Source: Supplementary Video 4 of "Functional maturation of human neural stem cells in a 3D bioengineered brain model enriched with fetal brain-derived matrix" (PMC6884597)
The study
The authors grow human induced neural stem cells (reprogrammed from neonatal foreskin fibroblasts) in ring-shaped porous silk scaffolds filled with collagen I gel, either alone or mixed with decellularized fetal or adult pig brain extracellular matrix (ECM), and test how the matrix affects differentiation into neurons and astrocytes and the function of the cells.

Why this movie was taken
It is one of six calcium recordings, covering three gels (fetal ECM, adult ECM, unsupplemented collagen I) at two ages (3 and 7 months). This one is a fetal ECM construct at 3 months, with no stimulus described. Cells were loaded with the calcium dye Fluo-4 (brighter when calcium rises), which is not specific to one cell type. Single greyscale panel, imaged at 37 °C; recorded at 20 frames per s and shown at 50 frames per s, 500 frames, so about 25 s of real time. No clock or scale bar is printed.

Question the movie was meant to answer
Is there spontaneous calcium activity in the cells of this construct at this age, and if so, where and with what timing?

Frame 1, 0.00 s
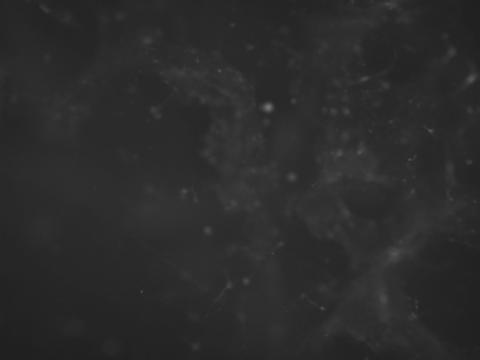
These are human neural stem cells that have had three months to differentiate into neurons and astrocytes inside a silk sponge filled with collagen and fetal brain ECM, a soft matrix they can attach to and extend processes through. Cells like these hold resting cytosolic calcium near 100 nM by pumping it out or into the ER. In neurons, firing opens voltage-gated channels and calcium jumps within tens of milliseconds, then decays over about a second; in astrocytes, IP3-driven release from the ER usually gives slower rises lasting seconds. Fluo-4 reports both, so timing and shape can suggest a cell type but not prove it. With no stimulus described, the recording asks whether any cells fire on their own, and whether they do so together.

At this moment most of the construct looks dim, consistent with low resting calcium. Rounded, soma-like cells lie scattered at different depths, some with fine processes, among hazy bands that are probably out-of-focus cells and matrix along the scaffold walls, perhaps with some silk autofluorescence. One round cell near the centre outshines its neighbours, but a single frame cannot tell a calcium rise from heavier dye loading, or from a dying cell with persistently high calcium. Only a change over time will show activity.

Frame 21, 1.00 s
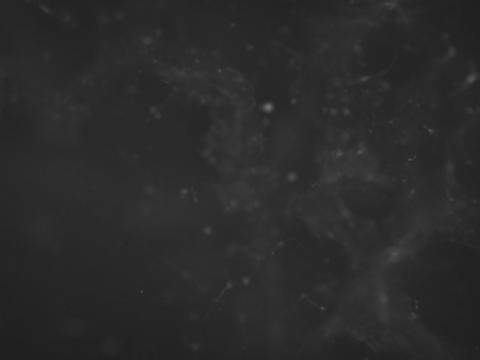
At least two, and probably three, cells raise their calcium within this first second, so the construct is spontaneously active from the start. A soma at the bottom of the hazy cell band, below and left of the brightest cell, is already dimming at the start, as if clearing an earlier event, and rises again at about 0.8 s. The middle cell in a row of three below the bright thin process toward the upper right follows at about 0.95 s, and a faint, blurred soma near the upper left probably rises at about 0.85 s. Each climbs within roughly 0.1 to 0.2 s, a speed that suits calcium entering through voltage-gated channels during firing, although quick ER release could do the same. The rises are small against the out-of-focus haze.

These cells lie far apart, so near-coincidence within a fifth of a second could mean shared drive, but one instance cannot separate that from chance. The brightest cell holds its level, which argues against a brief transient caught midway through its decay. Heavy dye loading or persistently raised calcium in a stressed cell fits better.

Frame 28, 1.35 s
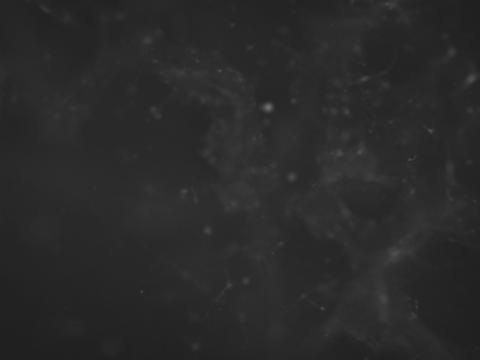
A small soma at the right edge of the hazy cell band fires off a clear calcium transient. It is lost in the haze at 1.05 s, stands out sharply by 1.15 s and has already lost half of its rise by about 1.30 s. A rise within two or three frames and a half-decay of about 0.15 to 0.2 s is what a short neuronal burst would give, with channels admitting calcium quickly and pumps and exchangers clearing a small load. Astrocyte calcium events are usually much longer; in rat cortex in vivo, spikes last about 25 s (PMC387267). Shape alone still does not prove that this is a neuron, since a progenitor could also have brief events.

The isolated round cell beside it and the brightest cell do not rise with it, so this is one cell's event and not a field-wide change. The bottom soma of the band and the middle cell of the row near the upper-right process meanwhile lose calcium gained just before 1.00 s. No wave leaves the active soma.

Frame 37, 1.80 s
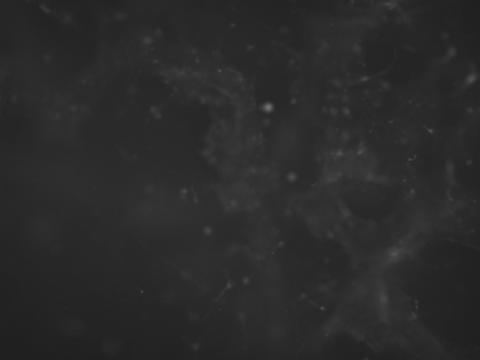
The cells of the band are mostly recovering through this 0.45 s. The small soma at its right edge finishes clearing its calcium, sinking from clearly visible at 1.35 s to near the haze by 1.80 s, and the soma at the bottom of the band also stays on its way down. A smooth fall over several hundred milliseconds fits pumps and exchangers returning calcium to the ER or out of the cell with no new entry.

Far from the band, a small soma at the right margin of the construct begins to brighten near 1.8 s, probably the start of its own event. No strong new rise appears in the band, and nothing spreads from cell to cell.

The brightest round cell has now held roughly its level for 1.8 s. A steady signal means that calcium entry and removal balance in that cell, at whatever level, and cannot separate a healthy, heavily loaded cell from one with chronically raised calcium.

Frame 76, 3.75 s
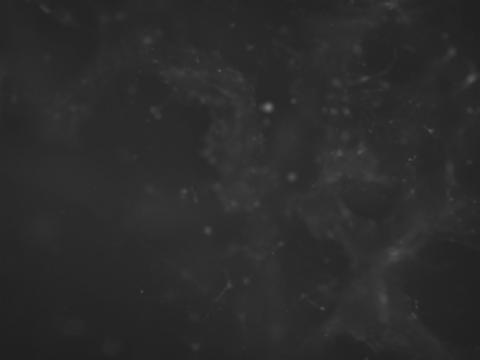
Two cells of the lower band become active, one of them from deep quiet. The soma at the bottom of the band, active in the first second, rises again at about 2.7 s and, before fully clearing, once more from about 3.4 s, reaching its highest level near 3.75 s. The cell at the band's left edge, at rest until now, jumps at 3.1 s within two frames and then decays slowly, with about 0.7 s to lose half of its rise. Fast entry and slow clearance suit a burst of firing, though rapid ER release could also start this way.

Other cells act too. The middle cell of the row below the upper-right process rises near 2.2 s and 3.55 s, about 1.3 to 1.4 s apart, which suggests a rhythm. The cell on the left of that process jumps at 3.55 s. The blurred soma near the upper left rises near 2.45 and 3.7 s. These events are mostly staggered and scattered, so nothing shows a wave or one synchronous burst. The brightest cell remains steady.

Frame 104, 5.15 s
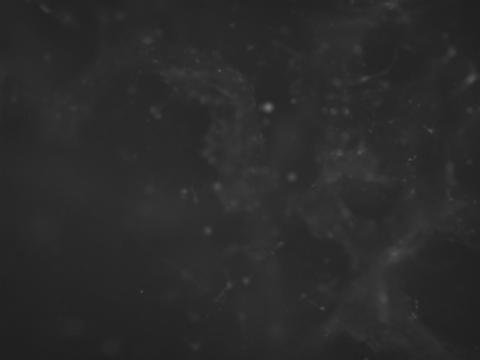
The cell at the left edge of the lower band now cycles its calcium. After its first jump it rises again at about 4.1 s, decays to roughly half its peak, and rises a third time at 5.1 s, so the events come about 1 s apart. Each climb takes 0.1 to 0.2 s and each fall takes most of a second. Its calcium does not return to the level held before its first jump, so each new entry or release arrives before clearance is complete. Repeated short bursts fit well; a fast ER release cycle in a progenitor remains possible.

The soma at the bottom of the band peaks near 3.9 s and then clears its calcium, reaching its low level by about 5.1 s. A longer rise starts at about 3.75 s in the round cell next to the process-bearing cell, well below the band, and builds in steps until about 5 s, slower than the band cells. The middle cell of the row rises again at 4.85 s, keeping its interval of about 1.3 s. The brightest cell stays steady, and no network-wide burst occurs.

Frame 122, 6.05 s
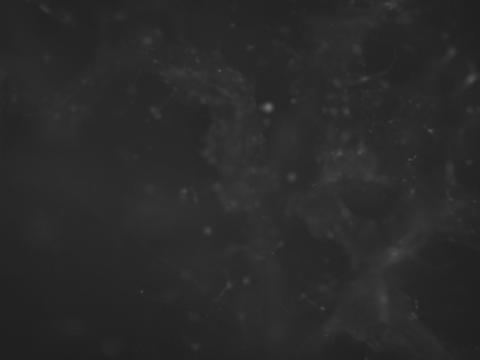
The cell at the left edge of the lower band clears most of its latest calcium load. Its soma dims gradually from 5.15 s, losing half of the rise in about 0.3 s and most of it by 6.05 s, but it stays above the resting level it had before its first event. Nearby round cells fall much less over the same time, and the small general dimming of the field is far slower. Calcium is probably being pumped back into the ER and out across the plasma membrane, with no new entry or release to offset it.

The rise took about 0.1 s and this fall takes most of a second. That asymmetry suits a short neuronal burst, in which channels admit calcium faster than pumps remove it, but a brief ER release in a progenitor or astrocyte could look similar.

The middle cell of the row near the upper-right process and the round cell beside the process-bearing cell, well below the band, also lose calcium, on their own schedules. No neighbour in the band takes over as the left-edge cell recovers, so nothing suggests a wave passing through the cluster.

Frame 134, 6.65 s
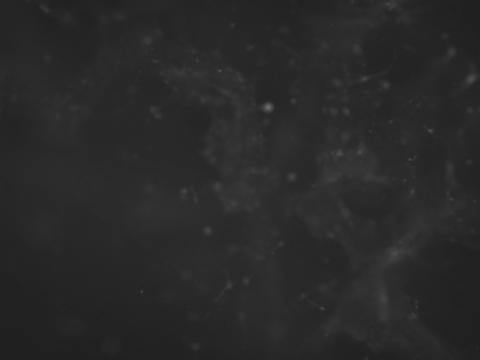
The cell at the left edge of the lower band raises its calcium again, about 1.15 s after its last rise. Its soma brightens between 6.15 and 6.35 s and is already falling, though still raised, at 6.65 s. With earlier rises near 3.1, 4.1 and 5.1 s, it has become active about once a second. Repeated short neuronal bursts fit that fast rise and slower fall. Cycles of ER release and refilling could also do it, though astrocyte oscillations are usually slower.

A separate round cell, on the right of the bright thin process toward the upper right, also brightens, climbing from about 6.4 s over some 0.3 s. This is a slower, larger rise than its weak earlier level and needs more time to show its decay.

The middle cell of the row below that process rises near 6.25 s, again about 1.4 s after its last event. It comes within a tenth of a second of the left-edge cell, but their periods differ, so such near-coincidences are expected now and then without any link. Nothing travels between the active cells.

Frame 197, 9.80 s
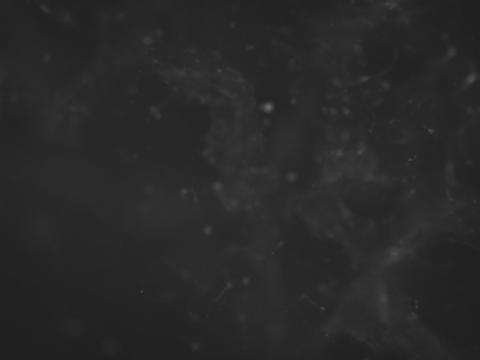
The small soma at the right edge of the lower band turns into a repeating cell. It fires at about 6.8, 7.65 and 9.05 s, each time jumping within about 0.1 s and losing half the rise in about 0.2 s, with a shape almost identical to its event near 1.1 s. Brief, stereotyped, all-or-none-looking transients with near-full recovery are what short neuronal bursts would give. They fit slow, astrocyte-like ER release poorly.

The cell at the left edge keeps cycling, with rises near 7.6, 8.65 and 9.75 s, still about one per second. The round cell beside the process-bearing cell, well below the band, rises at about 7.6 and 9.1 s and decays over half a second or more.

The cell on the right of the upper-right process reaches its peak near 7.0 s and then loses calcium slowly, needing about 2 s to fall by half, so its event is much longer than those in the band. Around 7.6 and 9.1 s several scattered cells rise close together, but the left-edge cell joins only the first, so a shared drive is not established. The brightest cell shows no transient.

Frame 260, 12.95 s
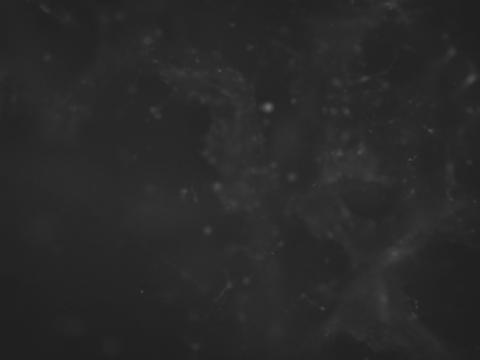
Two cells at opposite edges of the lower band keep firing, each with its own rhythm. The right-edge soma fires at about 10.55, 11.7 and 12.8 s, again with fast rises and half-decays near 0.2 s. The left-edge cell rises near 10.5, 11.35, 12.15 and 12.9 s, so its interval has shortened from about 1.0 to 0.8 s and its calcium between events is climbing. Faster bursting with less time for clearance would explain both, as would a speeding ER release cycle.

The cell on the right of the upper-right process clears its calcium by about 11 s, so its event lasted more than 4 s. That suits sustained ER release, as in an astrocyte or progenitor, better than one short burst, though prolonged firing remains possible. Its neighbour on the left of the same process behaves differently, with quick rises at about 11.8 and 12.45 s.

A blurred, out-of-focus soma just beneath the process-bearing cell, well below the band, appears abruptly at about 12.2 s and fades within half a second or so. Both band-edge cells rise together near 12.8 s, but their differing periods make occasional overlap likely. There is still no network burst.

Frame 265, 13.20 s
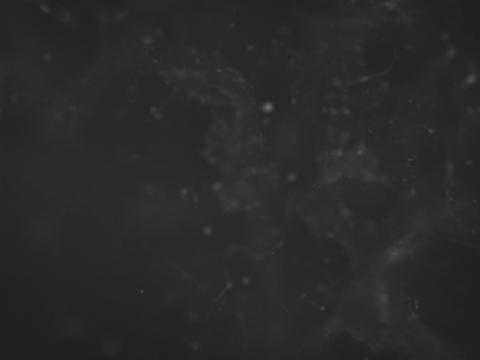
Both edge cells of the lower band now clear calcium from events that began at about 12.8 to 12.9 s. The small right-edge soma, past its peak at 12.95 s, loses about half of its remaining signal by 13.20 s, the same time course as its earlier recoveries. A small load rapidly pumped out or into the ER after a brief neuronal event fits this better than slow, astrocyte-like ER release. The left-edge cell falls only part of the way in the same quarter second, consistent with its slower clearance in earlier cycles.

The isolated round cell beside the right-edge soma holds steady, so a general focus shift is unlikely. The two band cells fall together because they happened to rise close together, and whether that reflects shared input cannot be told from one overlap.

As they recover, the round cell beside the process-bearing cell, well below the band, starts another rise at about 13.1 s. Its calcium climbs while that of the band cells falls, which again favours separate timing. The brightest cell and most others remain steady.

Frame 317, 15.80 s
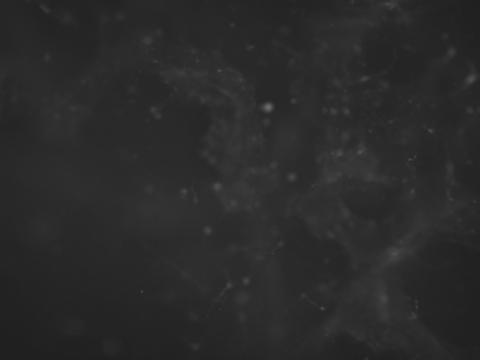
The active cells keep firing at their own rates, and several rise close together at the end. The left-edge cell of the lower band cycles faster, with rises near 13.55, 14.25, 14.9 and 15.75 s, so most of its intervals are now about 0.7 s. The small right-edge soma, which fired about every 0.85 to 1.5 s before, stays quiet for almost 3 s and then fires at 15.6 s. The cell on the left of the upper-right process has a sharp event at 13.3 s and decays over a second or more.

The blurred soma beneath the process-bearing cell, well below the band, fires at about 14.5 s, fades by 15.0 s, and fires again at 15.7 s. The sharper round cell just above it rises near 14.65 and 15.7 s. A faint cell just below the brightest one steps up at about 15.1 s and stays raised, a longer event than the others.

Near 15.6 to 15.8 s both band-edge cells and both cells below the band rise within about 0.2 s. This could be shared input, but these cells have different periods and have not risen together repeatedly, so chance overlap remains the simpler reading.

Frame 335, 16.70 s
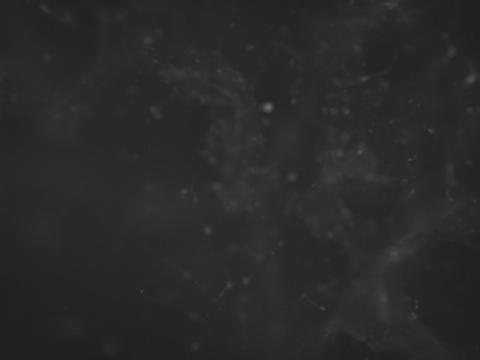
The cells that fired near 15.7 s now clear their calcium, each at its own pace. The small right-edge soma of the band sinks back first, losing half of its rise in about 0.2 s and most of it by 16.25 s. The blurred soma below the process-bearing cell loses half in about 0.4 s and fades gradually through the rest of the interval. The left-edge cell declines steadily from its peak, with no plateau, until about 16.65 s, in line with its earlier slow falls as pumps outpace entry. The round cell beside the process-bearing cell climbs a little further, to about 16.0 s, and then falls.

The cell below the brightest one stays raised throughout, so its event, which began before these, is of the slower kind. Clearance depends on each cell's own load and pumps, so staggered recovery cannot rule out a shared trigger.

Alternate frames repeat in this stretch, and several cells' intervals and decays lengthen here together. The displayed clock therefore probably stretches real time, and these recoveries were likely faster than they look.

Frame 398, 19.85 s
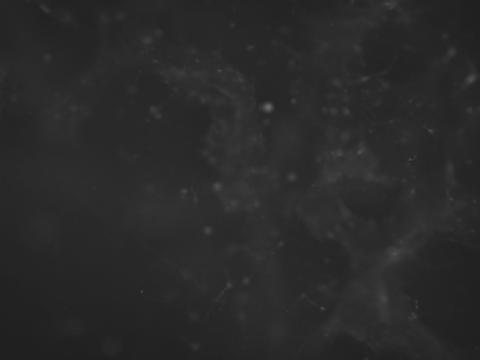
The left-edge cell of the lower band keeps up a regular rhythm. It rises near 16.85, 17.8, 18.45, 19.1 and 19.8 s, each time within about 0.1 s, and decays only part of the way before the next, so its calcium never returns to rest. The apparently longer intervals up to about 17.5 s fall where alternate frames repeat, so its true pace probably changes little. Regular bursting fits, and so does a fast ER release cycle.

The small soma at the right edge of the band is silent through the whole interval. The soma distinct at 19.85 s is a different one, at the bottom of the band, which rises from about 19.1 s over some 0.4 s, slower than the edge cells.

Elsewhere the blurred soma below the process-bearing cell fires at about 17.65 and 19.4 s, the round cell just above it at 18.4 s, and the cell on the left of the upper-right process at 17.7 s. The middle cell of the row below that process rises at about 17.5 and 19.05 s. The order varies from event to event, so nothing shows a wave or a common burst.

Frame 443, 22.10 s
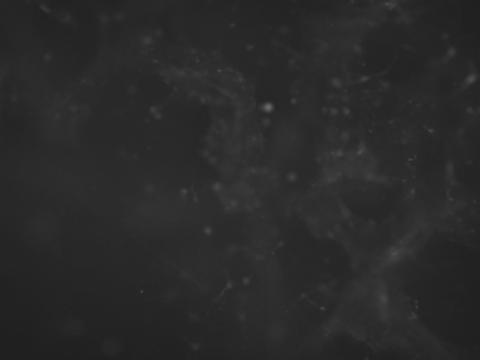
The cell on the left of the upper-right process raises its calcium in two steps, at about 21.35 and 21.95 s, the second starting before the first has cleared. This is not the cell that had the long event near 6.5 s, which sits on the right of the process and stays low here. Two quick rises stacking up suit repeated bursts in one cell, with fast ER release also possible.

The faint cell just below the brightest one rises at about 20.3 s, climbs slowly and is still raised at 22.10 s. It also had a long event from about 15.1 s, so it is probably a slow, recurring cell, as an astrocyte or progenitor releasing ER calcium might be. The brightest cell beside it shows no such rise.

The left-edge cell of the band continues with rises near 20.6, 21.2 and 21.75 s, about 0.6 s apart. The soma at the bottom of the band clears its event over about 1 s, slower than the right-edge soma, which stays silent. The blurred soma far below fires at about 20.65 and 21.2 s. The events remain scattered in time and place.

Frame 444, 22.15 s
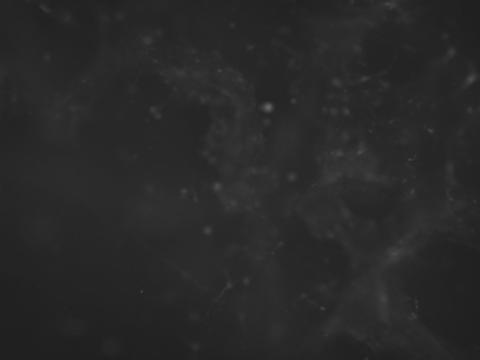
The left-edge cell of the lower band probably starts another calcium event in this single 50 ms step. Its soma brightens while almost everything else, including unconnected cells, the brightest cell, the haze and the matrix, dims slightly in the same instant. Pumps and exchangers need hundreds of milliseconds to clear a cytosolic load, and unrelated cells and matrix would not do so together, so that shared dimming is almost certainly a video compression refresh and not recovery. A cell that brightens against it is the more convincing for that, and a rise here follows its last one at about 21.75 s by 0.4 s, a little short of its recent interval.

The cell on the left of the upper-right process, which last rose at about 21.95 s, is partway through its decay. Its partner on the right of the process is still at its low level. The faint cell below the brightest one dims with the rest, but it was already clearly raised before this step, so its event stands.

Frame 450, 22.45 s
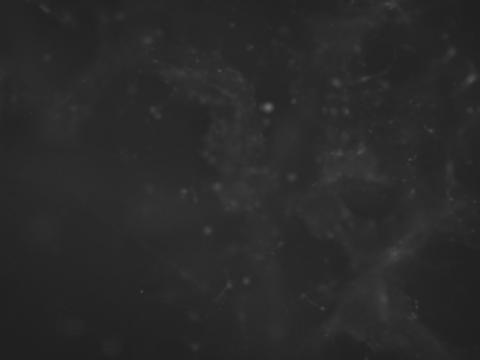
The cell on the left of the upper-right process raises its calcium again. It is low after its last event and jumps at about 22.40 s to a level as high as any it has reached, about half a second after its previous rise. Rises near 21.35, 21.95 and now 22.40 s make a run of closely spaced events, which suits a neuron bursting repeatedly, though fast ER release could also produce it. The round cell on the other side of the process stays at its low level, so the two do not act together here.

The left-edge cell of the lower band clears part of the calcium gained at about 22.15 s, falling gradually over these 0.3 s as it has after each earlier rise. Far below, the round cell beside the process-bearing cell starts a new rise at about 22.35 s, close in time to the cell at the process but remote from it.

The cell below the brightest one drifts slowly down, as expected for the end of its longer event, and the brightest cell itself shows no transient. One cell falling while others rise favours independent timing.

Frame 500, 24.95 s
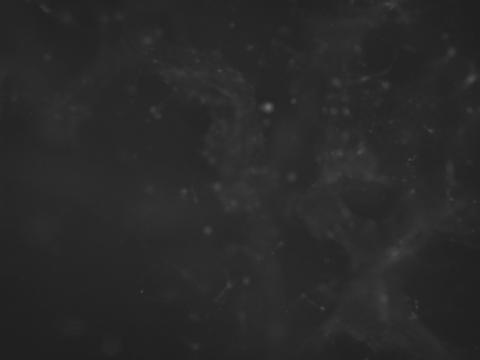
The round cell on the right of the thin process toward the upper right raises its calcium for a second time. It stays low until about 22.60 s, climbs to its peak by about 23.15 s and is still high at 24.95 s. This matches its first event near 6.5 s in size and slow course, about 16 s earlier. Sustained ER release in an astrocyte or progenitor fits a rise of a few hundred milliseconds held for more than 2 s, though prolonged firing could also do it. Its neighbour on the left of the process keeps firing quick events, near 23.55 and 23.95 s, on a raised level.

The left-edge cell of the lower band rises near 22.95, 23.65 and 24.35 s, still cycling at the end. A small faint soma well above the brightest cell, quiet until now, fires once at about 23.95 s and has mostly recovered by 24.95 s. The cell below the brightest one clears its long event. Alternate frames repeat here, so intervals are less certain.

The brightest cell shows no transient in 25 s. Spontaneous activity is clear and involves at least a dozen scattered cells with their own rhythms, with no travelling wave or network burst. The signals do not establish cell type.

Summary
Human neural stem cells, three months into differentiation, show clear spontaneous calcium activity in at least a dozen scattered somata. It is present from the first second. A soma at the right edge of the hazy band fires eight brief events (1.1, 6.8, 7.65, 9.05, 10.55, 11.7, 12.8 and 15.6 s), each rising within about 0.1 s and halving in about 0.2 s, then falls silent. The band's left-edge cell is at rest until 3.1 s, then cycles to the end. The band's bottom soma rises near 0.8, 2.7, 3.4 and 19.2 s. Of two cells flanking the upper-right process, the right one has long events from about 6.5 and 22.7 s, the left one quick events from 3.55 s. A blurred soma far below fires from 12.2 s, and a cell just above it every 1 to 4 s. The middle cell of a row below the process rises about every 1.4 s. No wave or network burst appears.

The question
Yes: there is spontaneous calcium activity, in scattered single cells. Compare the left-edge cell at 0.00 and 5.15 s, the right-edge soma at 1.05 and 1.15 s, and the right process cell at 6.05, 6.65 and 24.95 s. Kinetics fall into two rough kinds: quick events lasting about a second or less, and slow ones lasting several seconds. Quick events suit neuronal bursts; slow ones suit ER release, but Fluo-4 cannot name the cell type, and it tends to load glia in slices (PMC11727817). Event overlap between ten cells is no greater than when their timings are shuffled, so activity looks independent. The same detection finds 17 changing sites here, 5 in the 3-month adult-ECM movie and 1 in the collagen-only one, but one field each cannot show a matrix effect. Alternate frames repeat from about 15.05 to 17.45 s and after 22.2 s, which probably stretches the clock there, and a compression step falls at 22.15 s.

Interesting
First, the left-edge cell speeds up, from about 1 s between events near 5 s to about 0.65 s near 20 s, while its calcium between events climbs. A faint soma at the upper left speeds up similarly, but the middle cell of the row keeps its 1.4 s period, so this is not just a clock fault. It could be growing excitability in a bursting neuron or a faster ER cycle. I am confident of the rhythm, not the mechanism. In human midbrain stem cells, removing external calcium or depleting stores both reduce spontaneous transients (PMC5671755). Tetrodotoxin, then store depletion, then staining of the same cell would test this.

Second, two cells flanking one process behave differently: the left fires quick events, the right slow ones. The left fires a run from 21.35 s before the right rises at about 22.7 s, as a neuron driving an astrocyte might. But the right cell's first rise followed no such run, so confidence is low. Paired recording with gap-junction and transmitter block could test a link.

Third, the brightest cell shows no transient, only a slow dimming shared with the field. It may be heavily loaded, or stressed with raised calcium. A ratiometric dye, a viability stain and a depolarising potassium pulse would separate these.

